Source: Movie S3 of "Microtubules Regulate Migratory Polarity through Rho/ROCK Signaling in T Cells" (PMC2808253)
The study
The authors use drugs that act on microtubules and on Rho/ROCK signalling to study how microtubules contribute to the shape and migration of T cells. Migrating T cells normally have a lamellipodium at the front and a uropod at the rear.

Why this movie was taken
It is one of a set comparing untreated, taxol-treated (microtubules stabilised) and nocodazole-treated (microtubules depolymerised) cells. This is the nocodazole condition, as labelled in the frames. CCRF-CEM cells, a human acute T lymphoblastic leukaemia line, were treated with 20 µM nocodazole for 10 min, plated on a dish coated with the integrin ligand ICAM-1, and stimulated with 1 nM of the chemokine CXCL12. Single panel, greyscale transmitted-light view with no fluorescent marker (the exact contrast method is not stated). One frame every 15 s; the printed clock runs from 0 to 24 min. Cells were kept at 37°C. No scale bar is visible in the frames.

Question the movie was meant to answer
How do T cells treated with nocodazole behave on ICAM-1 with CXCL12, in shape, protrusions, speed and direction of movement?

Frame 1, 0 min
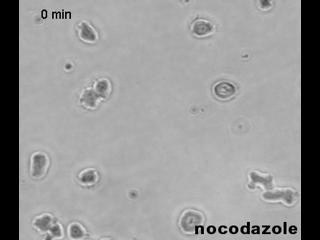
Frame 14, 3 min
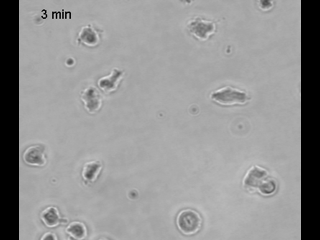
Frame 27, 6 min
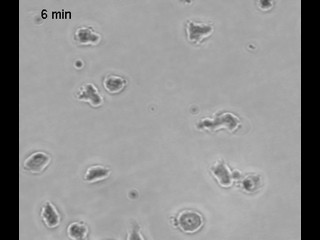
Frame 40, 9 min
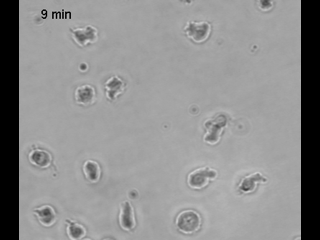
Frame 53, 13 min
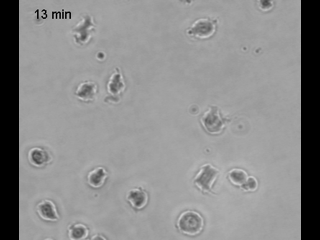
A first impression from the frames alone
Repeated rounding and elongation may be a cell-autonomous contractile oscillation. Seen: this cell is compact around frames 3, 9-12, 20, 29-32, 49-54, 69 and 88-94, and stretched or lobed around frames 6, 14-15, 26-27, 37-43, 57-61, 74, 80-85 and 97-100. The gaps are minutes long, irregular, and seem longer later. Neighbours cycle out of step. Established: microtubule loss induces cortical contractile oscillations in several other cell types. Inference: T cells may have a similar noisy Rho/myosin oscillator, seen here as whole-cell shape cycles on ICAM-1. The notes describe instability but do not ask whether it has a time scale or slows.

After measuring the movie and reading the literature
One drug-treated T cell keeps changing shape
After its microtubules were dissolved, one of six tracked T cells kept stretching and rounding up every few minutes, but its timing was not shown to be more regular than random shape changes would give.

First, what is missing. Nothing in this film reports Rho, myosin, calcium or force, so a contractile oscillator is untested. The rhythm test came out negative in three of four outline settings. The one ROCK-inhibitor film analysed, S8, did not show that the shape changes stop: aspect ratio kept rising and falling after Y-27632.

What is seen: a T cell crawling normally keeps one front and one tail. Here, with microtubules dissolved, one cell of six measured repeatedly stretched and rounded up, switching 15 times while the other five switched at most four times. It is drawn out at frame 26, round at 29, drawn out at 58 and 81-84, compact at 88, and drawn out again from 97. Frames listed as stretched average an aspect ratio of 1.84 and compact ones 1.30, with overlapping ranges. Events are about 3.3 minutes apart.

A clock is not supported. Against random shape change with the same memory, the repeat signal gave p=0.035, 0.07, 0.13 and 0.32, and peak spacing was not significantly regular. The method found a planted rhythm at low and medium noise but not reliably at high noise, so a weak rhythm could be missed. The spectrum was borderline at a different period (p=0.054). Slowing appears in the reader's compact frames and in cell length, but not in the stretched frames or consistently in aspect ratio.

Nor can I tie this cell's restlessness firmly to the drug. Four control cells switched 0-2 times, which favours a drug effect, but five of six treated cells also switched little, and two controls varied in aspect ratio by nearly as much. Movie S8 has one elongation before the inhibitor, too brief to time; S10 yields one weakly changing cell (p=0.055).

The likeliest reading is the authors' own, narrowed to this cell: it cannot hold an axis, so lobes form, retract and form elsewhere. Elongations point in different directions by eye, though angles were not measured. The paper says of this film that polarity is unstable and protrusions are transient, and Figs 1A and 1C show lobed and rounded states in sequence. That RhoA is activated is the paper's population result, an inference here. Nocodazole dendritic cells oscillate in direction and endothelial Rho is excitable, so an oscillator is conceivable. What would be new is only its time scale, and one trace cannot establish that.

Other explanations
(1) Noisy Rho/myosin oscillator of about 3.5-4 min (about 12%). FOR: a bump at lag 14-16 in three of four masks; pulsatile, excitable Rho in endothelial cells. AGAINST: significant in one mask only, other measures negative, five other cells do not switch often; contraction never measured.
(2) Ordinary amoeboid elongation and contraction, or an individual very active cell, not caused by the drug (about 17%). FOR: 1 of 6 treated cells; control cells elongate by similar amounts; one of three control cells has the same short shape memory (1/e lag 2 frames). AGAINST: the other two controls hold shape longer (8 frames, against 2 here) and four controls switch 0-2 times. The sample is too small to settle it.
(3) Focus or attachment change (about 5%). FOR: the halo changes when round. AGAINST: cells beside it stay in focus and the outline changes are gross.
(4) Contact with neighbours (about 1%). AGAINST: shape changes while free, no general synchrony.

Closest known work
Nearest opened: PMC2808253, the source: same cells, same instability and transient protrusions; no timing analysis. What is left as new is only an unproven time scale in one cell.
PMC7265309 (opened): dendritic cells in nocodazole show 'directional oscillations' in microchannels and hypercontractility; differs in cell type, confinement, and being direction reversal, not rounding.
PMC11378911 (opened): excitable Rho with myosin 2 as slow negative feedback in endothelial cells, with nocodazole used to enhance Rho dynamics; differs in cell type and has sensors.
PMC2705188 (abstract only): microtubule loss activates RhoA and contraction, including in non-adhering cells.
PMC3522013 (partial abstract): vincristine and amoeboid motility via GEF-H1/RhoA/ROCK.
Cortical shape oscillations after microtubule loss in other cells are recalled only; two guessed ids were not in the open collection.

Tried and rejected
Circularity (insensitive). Peak regularity at high prominence (CV 0.12) left out later peaks and did not survive other masks or surrogates. Slowing: present in one list of frames and in major axis, absent elsewhere. Phase relation: none general. S10 and S11 tracks too broken for a replicate. ROCK dependence from S8: not shown, as shape changes continued after Y-27632.

